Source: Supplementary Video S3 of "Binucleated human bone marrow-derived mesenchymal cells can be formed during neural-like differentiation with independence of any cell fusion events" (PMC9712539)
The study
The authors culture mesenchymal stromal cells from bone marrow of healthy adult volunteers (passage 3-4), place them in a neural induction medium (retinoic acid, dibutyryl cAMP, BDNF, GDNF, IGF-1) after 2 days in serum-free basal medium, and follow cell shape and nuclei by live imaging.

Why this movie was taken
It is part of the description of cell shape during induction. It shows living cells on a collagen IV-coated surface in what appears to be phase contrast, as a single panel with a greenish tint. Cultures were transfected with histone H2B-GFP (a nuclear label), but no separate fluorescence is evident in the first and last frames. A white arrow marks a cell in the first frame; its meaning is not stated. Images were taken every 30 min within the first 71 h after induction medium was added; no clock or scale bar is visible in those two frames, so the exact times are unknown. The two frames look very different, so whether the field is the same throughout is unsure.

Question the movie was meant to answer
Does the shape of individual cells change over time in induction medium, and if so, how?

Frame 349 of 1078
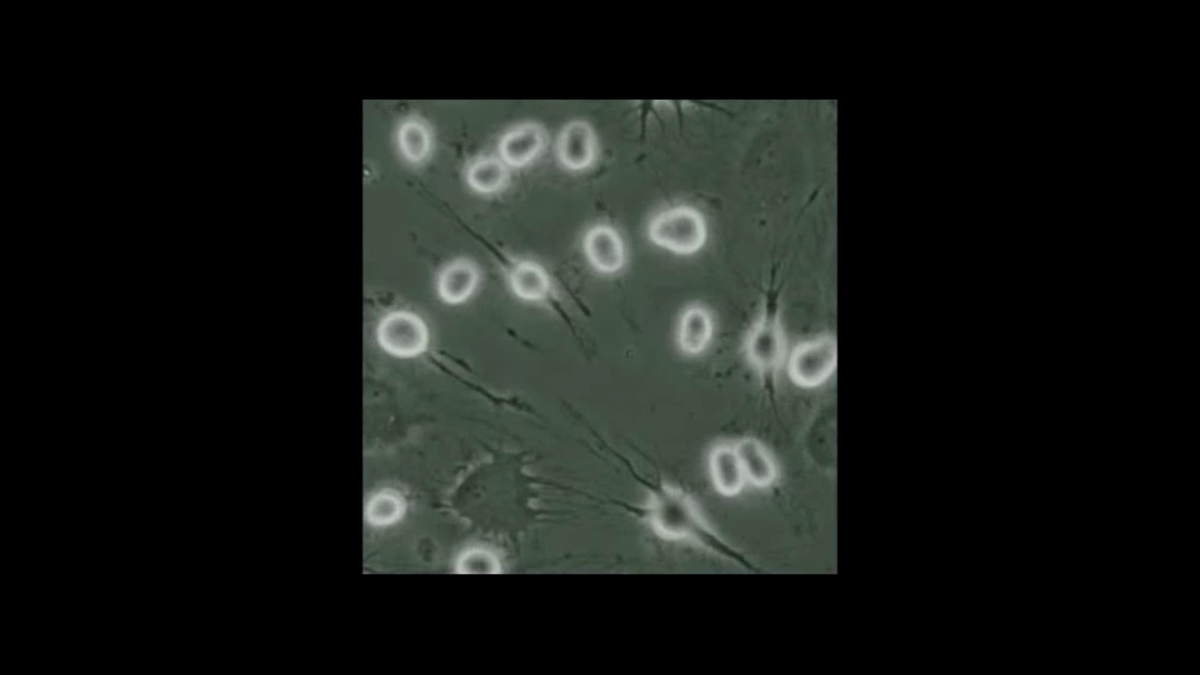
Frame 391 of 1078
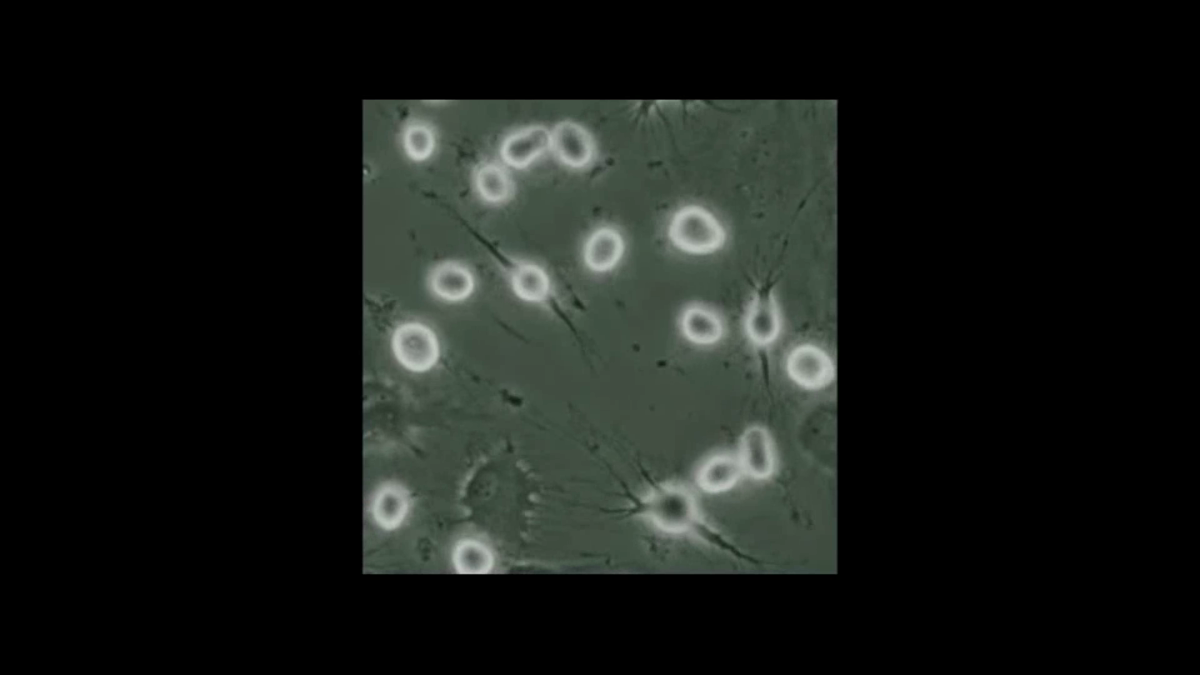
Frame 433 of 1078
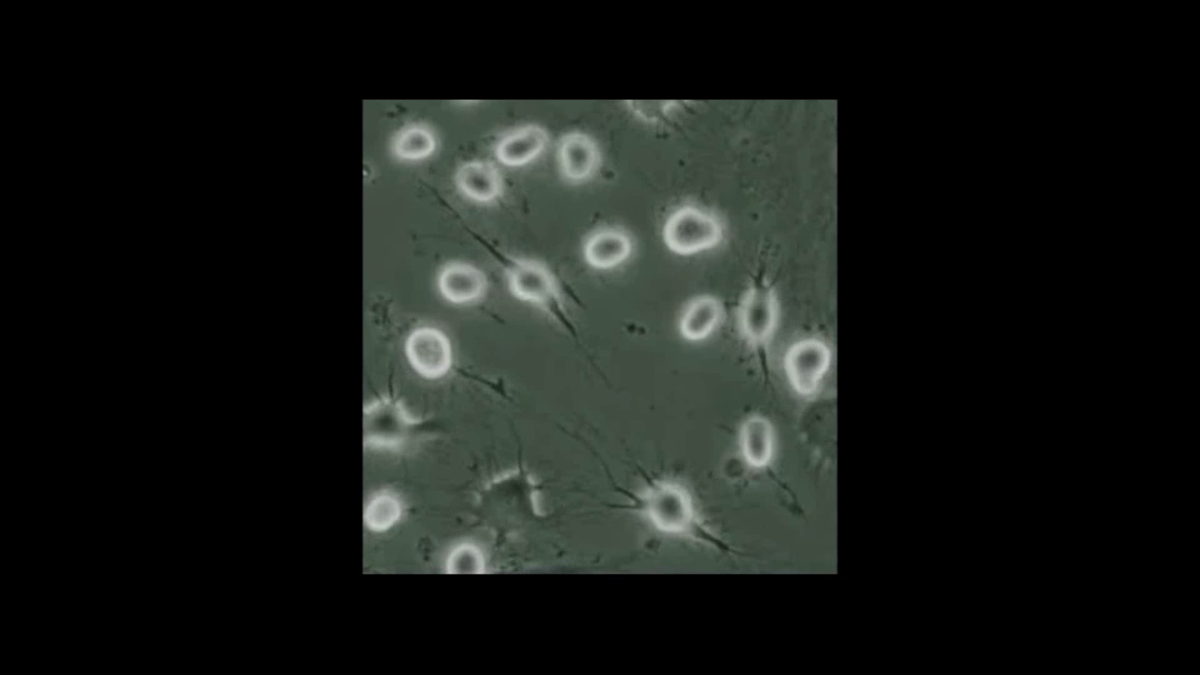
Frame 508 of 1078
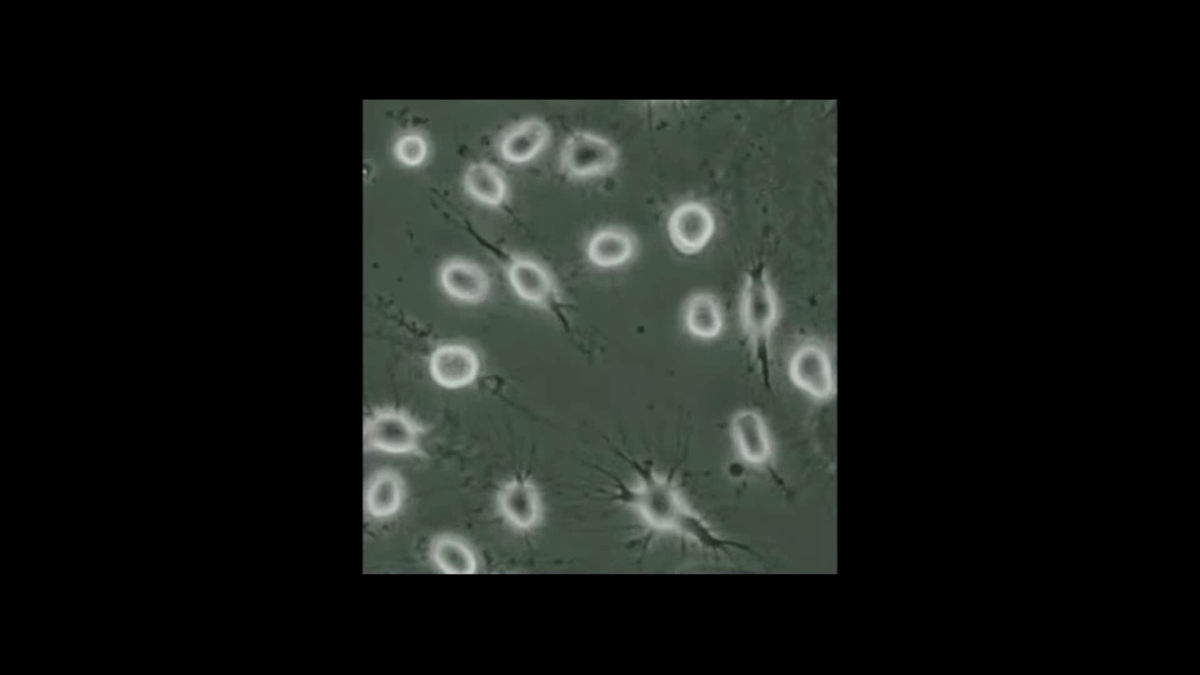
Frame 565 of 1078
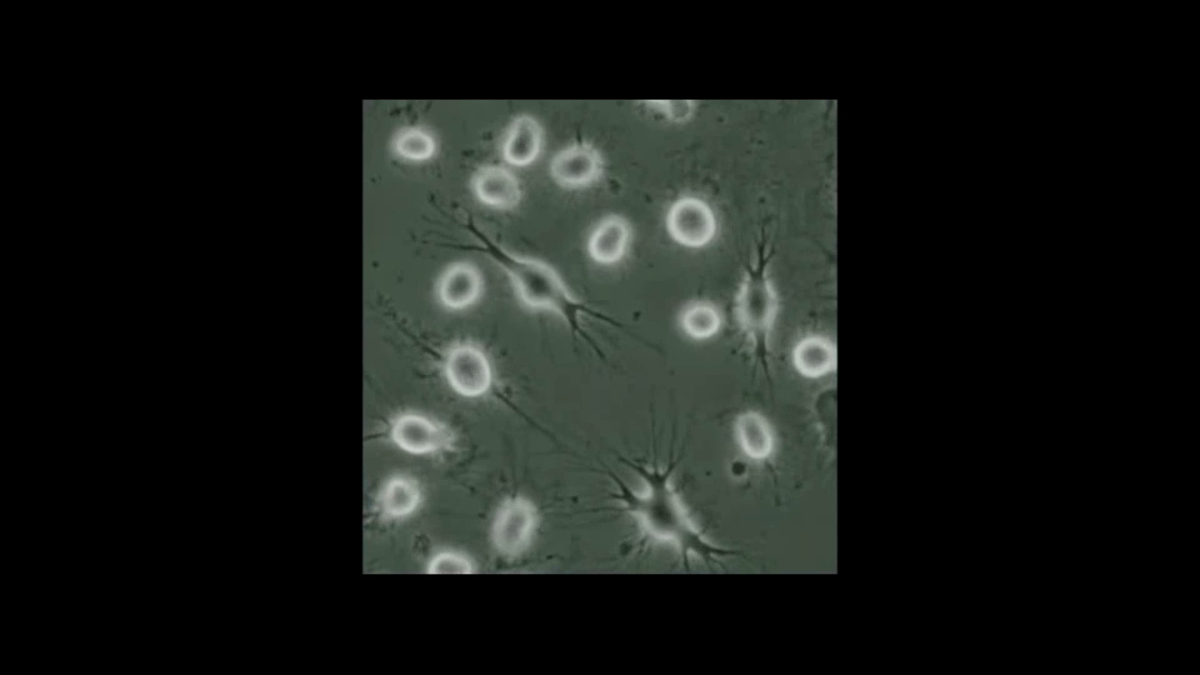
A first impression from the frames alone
A second, still-round cell moves its body along a rebuilt process, hours before the arrowed cell does. Frames: the ball hardly shifts up to frame 339. It then steps inward and downward around frames 349-370, roughly holds its place to about frame 493, and steps again around frames 508-554. The total is about two body-diameters, in the direction of its long process, and a speckled trail lies behind it. The first step follows the refilling of that process. The summary described body translocation as one cell only; this looks like a slower, earlier version in a cell with no obvious taper. Inference: a thin process that fills and empties may still carry traction, or the body may be pulled along a residual tether. Either would make translocation a more general ability of rounded cells.

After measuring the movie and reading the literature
A rounded cell creeps along its leftover strand
One of two rounded marrow stromal cells with a strand that thinned and refilled moved nearly two body widths along it over about 16 hours before flattening again, while the other drifted slightly away from its strand, so the movement is real but its cause is untested.

The movement is real in one cell; the proposed cause is untested, and the timing test did not support it. At the left edge a spindle-shaped cell with a long process toward the lower right rounds up, leaving a broken dark strand and knots. It sits nearly still for hours. Then, still a bright sphere, it advances along that line: its front edge moves 95 px, against a body of 55 px, in about 16 hours. Ten other rounded cells shifted 6-26 px, and image shift at the steps is below half a pixel.

It moves in bursts near frames 341-359, 425-441 and 503-517, with backward slides between, so the first reader's two-step account is incomplete. In the first burst two strands thicken, the ball moves in the same interval and the next, and as they fade it slips back. Over the whole run this link is weak: with repeated images removed, strand signal before a step does not predict it, and the best correlation (0.37, uncorrected p=0.04 of ten tests) is with signal after it. At 30 minutes per image, order inside the first burst cannot be resolved.

Other evidence cuts against generality. A second ball in the same field has a strand that fades and refills, yet it ends slightly away from that strand. So one of two strand-bearing balls examined followed its strand. One earlier 16 px shift of the left-edge ball had no filled strand. A ball in S1 with no visible process moved nearly two diameters, and the authors show spherical cells migrating in Figs 7 and 8. A visible strand may therefore be unnecessary.

One cell supports the process-directed reading elsewhere: in S4 a rounded cell grew opposite processes, moved 167 px along one and 164 px back along the other. There the processes were growing, so this does not test reuse of an old strand.

The left-edge cell does not become neuron-like; it flattens by frame 601, so the movement may precede a return to mesenchymal form. A pull from the stellate neighbour on the same line is not excluded.

The source paper reports round-cell migration and reversion, but in the text and figures read not this cell or its strand. Bodies moving along a process are well known in Schwann cells and neurons. What is left is one example of a rounded stromal cell moving along the line of its own former process: a new case of a known kind, low interest until strand cutting and faster imaging are done.

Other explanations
1) Ordinary migration of rounded intermediate cells, the strand only marking the path (about 33%). For: the authors' Figs 7 and 8 and S10 show it; a ball in S1 travels about 1.8 diameters with no visible process; the 303-309 shift has no filled strand; a second S3 ball with a strand that empties and refills to its lower right ended about 10-20 px AWAY from that strand (early positions uncertain because it touches a partner that then bursts). Against: ten other balls hardly moved; the path follows the old process axis.
2) Passive pull by the stellate neighbour on the same line (about 8%). For: near-continuous strands at 347-365 and about 459-491. Against: no bond can be resolved; the neighbour was not tracked, so this is not excluded.
3) Early re-spreading shifting the outline (about 3%). For: flattening by 601. Against: the ball stays 50-60 px wide during the steps.
4) Drift, splicing or edge clipping (about 1%): see checks.

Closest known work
NEAREST: PMC9712539 (source, opened): spherical intermediate cells migrate (Figs 7, 8; S10-S13) and revert to mesenchymal shape. Left as new: one such cell moving along the line of its own old process.
PMC3522601 (opened, passages): cultured Schwann cells send out a process and the soma follows, may reverse; spindle-shaped cells, mechanism tested with myosin and actin drugs.
PMC11790904 (opened, passages): saltatory somal translocation after leading-process extension in neurons, causal tests; different cell.
PMC10848534 (opened, passages): same group, nuclear movement in non-migrating intermediate cells.
PMC8187441 (opened, passages): rounding then neurite growth in MSCs; nothing on translocation in passages read.
PMC7614879 and PMC10165398 (abstract openings only): retraction fibres as memory of shape after mitotic rounding, and in interphase rounding.

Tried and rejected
Ring-centroid tracker jumped between touching balls, replaced. Automatic tracking of moving cells in S4, S10 and the arrowed cell lost many frames; S4 was redone with eye-picked anchors, S10 and the arrowed cell rest on image sheets and figures. S1: 75 balls kept, 7 moved over one diameter, 2 over 1.5, but inspection of the four farthest showed mislinks, so no rate is claimed. Search for the S3 field in S1 failed (best match 0.32), so independence of S1 is unproven. First lag test contained repeated images; after removing them its significance mostly weakened. In a check the first-row eye anchors carry the label strip (about 12 px in S3, 33 px in S4), and some early pair-cell segments merged with the partner; displacements in S4 are unaffected, the pair-cell value is approximate.

